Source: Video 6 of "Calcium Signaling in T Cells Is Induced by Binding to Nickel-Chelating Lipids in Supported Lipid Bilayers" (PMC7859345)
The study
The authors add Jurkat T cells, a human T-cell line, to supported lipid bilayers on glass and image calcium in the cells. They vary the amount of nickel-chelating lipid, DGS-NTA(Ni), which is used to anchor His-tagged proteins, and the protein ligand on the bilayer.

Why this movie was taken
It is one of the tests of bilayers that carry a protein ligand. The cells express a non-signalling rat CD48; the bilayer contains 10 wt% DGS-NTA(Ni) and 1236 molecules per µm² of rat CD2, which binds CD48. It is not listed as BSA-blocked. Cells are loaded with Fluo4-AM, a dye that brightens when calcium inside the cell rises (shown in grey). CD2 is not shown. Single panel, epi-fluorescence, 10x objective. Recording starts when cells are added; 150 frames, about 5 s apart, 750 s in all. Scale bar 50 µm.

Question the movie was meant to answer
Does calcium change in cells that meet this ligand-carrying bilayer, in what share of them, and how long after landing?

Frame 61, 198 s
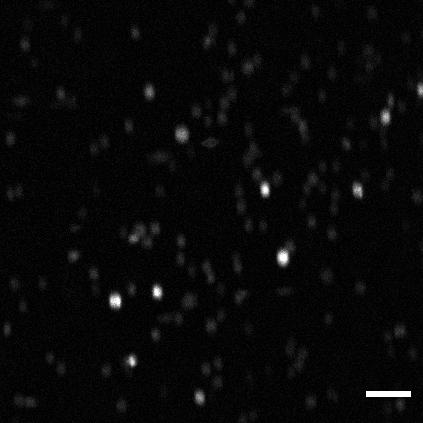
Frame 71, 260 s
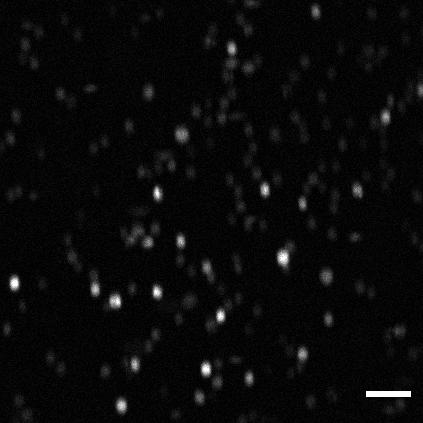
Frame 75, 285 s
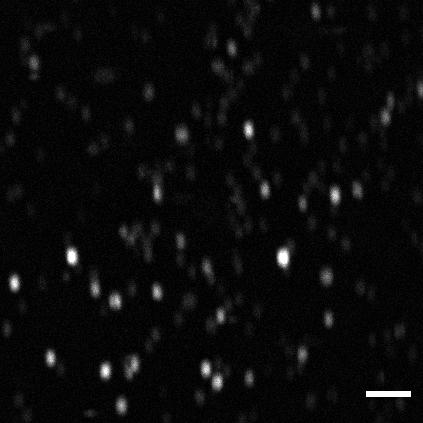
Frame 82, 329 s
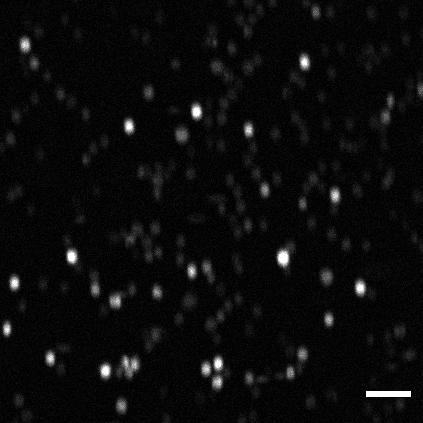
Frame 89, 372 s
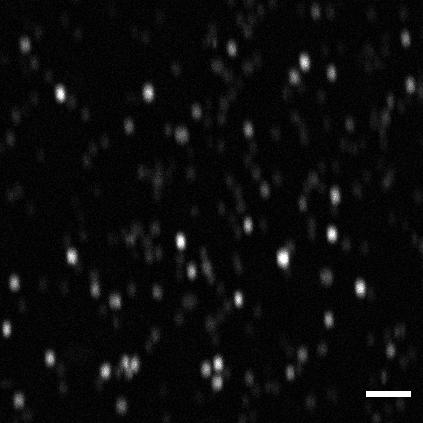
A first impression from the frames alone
Early responders seem concentrated in some regions while a crowd that landed at least as early stays mostly silent. By frames 42-49 many cells have landed in the upper right and upper centre. Yet at frames 67-80 most intense cells lie in the sparser lower half, including groups in which several members fire: three cells at the bottom centre and a tight group to their left. The crowded upper column remains mostly dim. The notes tested whether neighbours fire within three frames, not whether response probability varies by place over minutes. A patchy bilayer (defects, uneven nickel lipid or CD2) would give local hot spots without synchrony and fits the summary's idea that the surface is the trigger. Local crowding that lowers responsiveness is the alternative. This is a visual impression, not a count.

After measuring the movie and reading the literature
Lower half of field signals first, then evens out
In one movie, 29 of 45 first-landing T cells in the lower half of the picture showed an early calcium rise against 18 of 56 in the upper half, but cells landing later showed no such difference, and neither crowding nor a fixed surface flaw accounts for it in the tests that could be run.

What cannot be tested comes first: no image of the bilayer or of CD2 exists for this field, so the cause stays open. One test I could add, for cells arriving as a batch, came out negative (650 pairs landing within one frame, r=0.007, p=0.32).

The first reader's impression is right for lower versus upper. Of the cells landed by frame 49, 29 of 45 in the lower half had fired by frame 90, against 18 of 56 in the upper half and 13 of 44 in the upper right and centre, although the upper-right cells landed slightly earlier. Left versus right shows no significant difference. A count without tracking agrees, 26 of 37 against 12 of 33, and flashes planted in dim upper-right cells were recovered 42 times of 45, so crowding does not hide responders. The direction is the same in four landing sub-windows. Corrected for choice of region, p is 0.012.

The contrast then passes. After frame 90 the odds ratio is 0.99, and cells landing in frames 50-100 respond alike, 34 of 70 and 42 of 87. A still later group even reverses, 10 of 18 upper right against 8 of 37 lower. Over the whole movie the spatial tests are not significant.

This speaks against a fixed patchy bilayer, which should act on later arrivals too; early outcomes do not predict those of later cells landing nearby (r=0.008). A patch that fades is not excluded. Crowding does go with fewer responses in this movie, but correcting for it moves the early odds ratio only from 3.1 to 2.8, and among early upper cells the crowded ones fired more, 8 of 16 against 7 of 26.

None of four testable movies repeats the lower/upper bias. Some weak spatial structure appears elsewhere: short-range clustering on OKT3, and marginal whole-movie results in movies 3 and 8. The BSA movie has too few responders.

I therefore read it as a one-off imbalance among first landers, probably chance enlarged by choosing region and window afterwards, possibly a short-lived condition at cell addition. Both are inferences. The paper plots one pooled fraction and time per experiment, with which my first-150 values roughly agree (0.59-0.61, about 200 s). I found no published account of such a pattern. Practical note: among those first 150 cells, 46 of 64 lower and 45 of 86 upper responded, so one small field mixes unequal parts.

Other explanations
1) Fixed bilayer patches (nickel lipid, CD2, defects), about 12%. For: early contrast survives look-elsewhere control. Against: early outcomes do not predict later landers nearby (107 early, 227 later cells; r=0.008, p=0.45 at 25 px; r=-0.05, p=0.76 at 50 px); OR 0.99 after frame 90; late reversal. Cannot be excluded if patches fade; short-range pairs at 12-25 px are marginal (r=0.068, p=0.047).
2) Crowding lowers responsiveness, about 10%. For: in this movie hazard falls with neighbours (OR per log2 unit 0.59, z=-3.8 at 15 px; 0.72 at 30; 0.57 at 60). Against: adjusting moves the regional OR only from 3.1 to 2.8; upper cells with 2-3 neighbours fired more than those with 0-1 (8/16 vs 7/26), lower cells alike (10/15 vs 16/22); movie 3 weak (z=-2.0 at 15 px only), movies 4, 5, 8 not significant. The density effect may be separate from the regional one, or partly a tracking effect.
3) Arrival batch with shared history, about 5%. My earlier favourite among biological causes; the test came out against it: cells landing within one frame of each other are no more alike than expected within region (650 pairs, r=0.007, p=0.32; within 100 px, 115 pairs, p=0.48; lower alone p=0.086).
4) Artefact (illumination, dye, lost tracks, weak adhesion), about 8%. For: baseline lower in the upper right (20.4 vs 24.6). Against: same fold rise of responders, 7.3; displacement 1.4 px in both; spike-ins 42/45 recovered.

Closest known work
PMC7859345 (source; opened): same movie; pooled signalling fraction and time. PMC5511169 (CalQuo2; opened, passages): Jurkat landing assay with triggered fraction and triggering time, pooled; the passages describe no response by position. PMC7820804 (soft bilayers; opened, passages): Jurkat cells with rat CD48 on rat CD2 / 2% DGS-NTA(Ni) bilayers, calcium counted as triggered fraction and time; tests stiffness, not position. PMC7018708 (macrophage quorum licensing; search abstract only): cell-density history sets activation; different cell, stimulus and timescale. Left as new: only a transient within-field imbalance in one movie, with no cause shown.

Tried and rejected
Fixed surface map (early outcomes do not predict later ones nearby). Crowding (density effect present here but does not explain the regional contrast). Arrival batch (no similarity of co-landing cells). Hidden responders (spike-ins recovered 42/45). Illumination, dye and mobility. Synchronous clusters (bottom trio at frames 65, 71, 81).

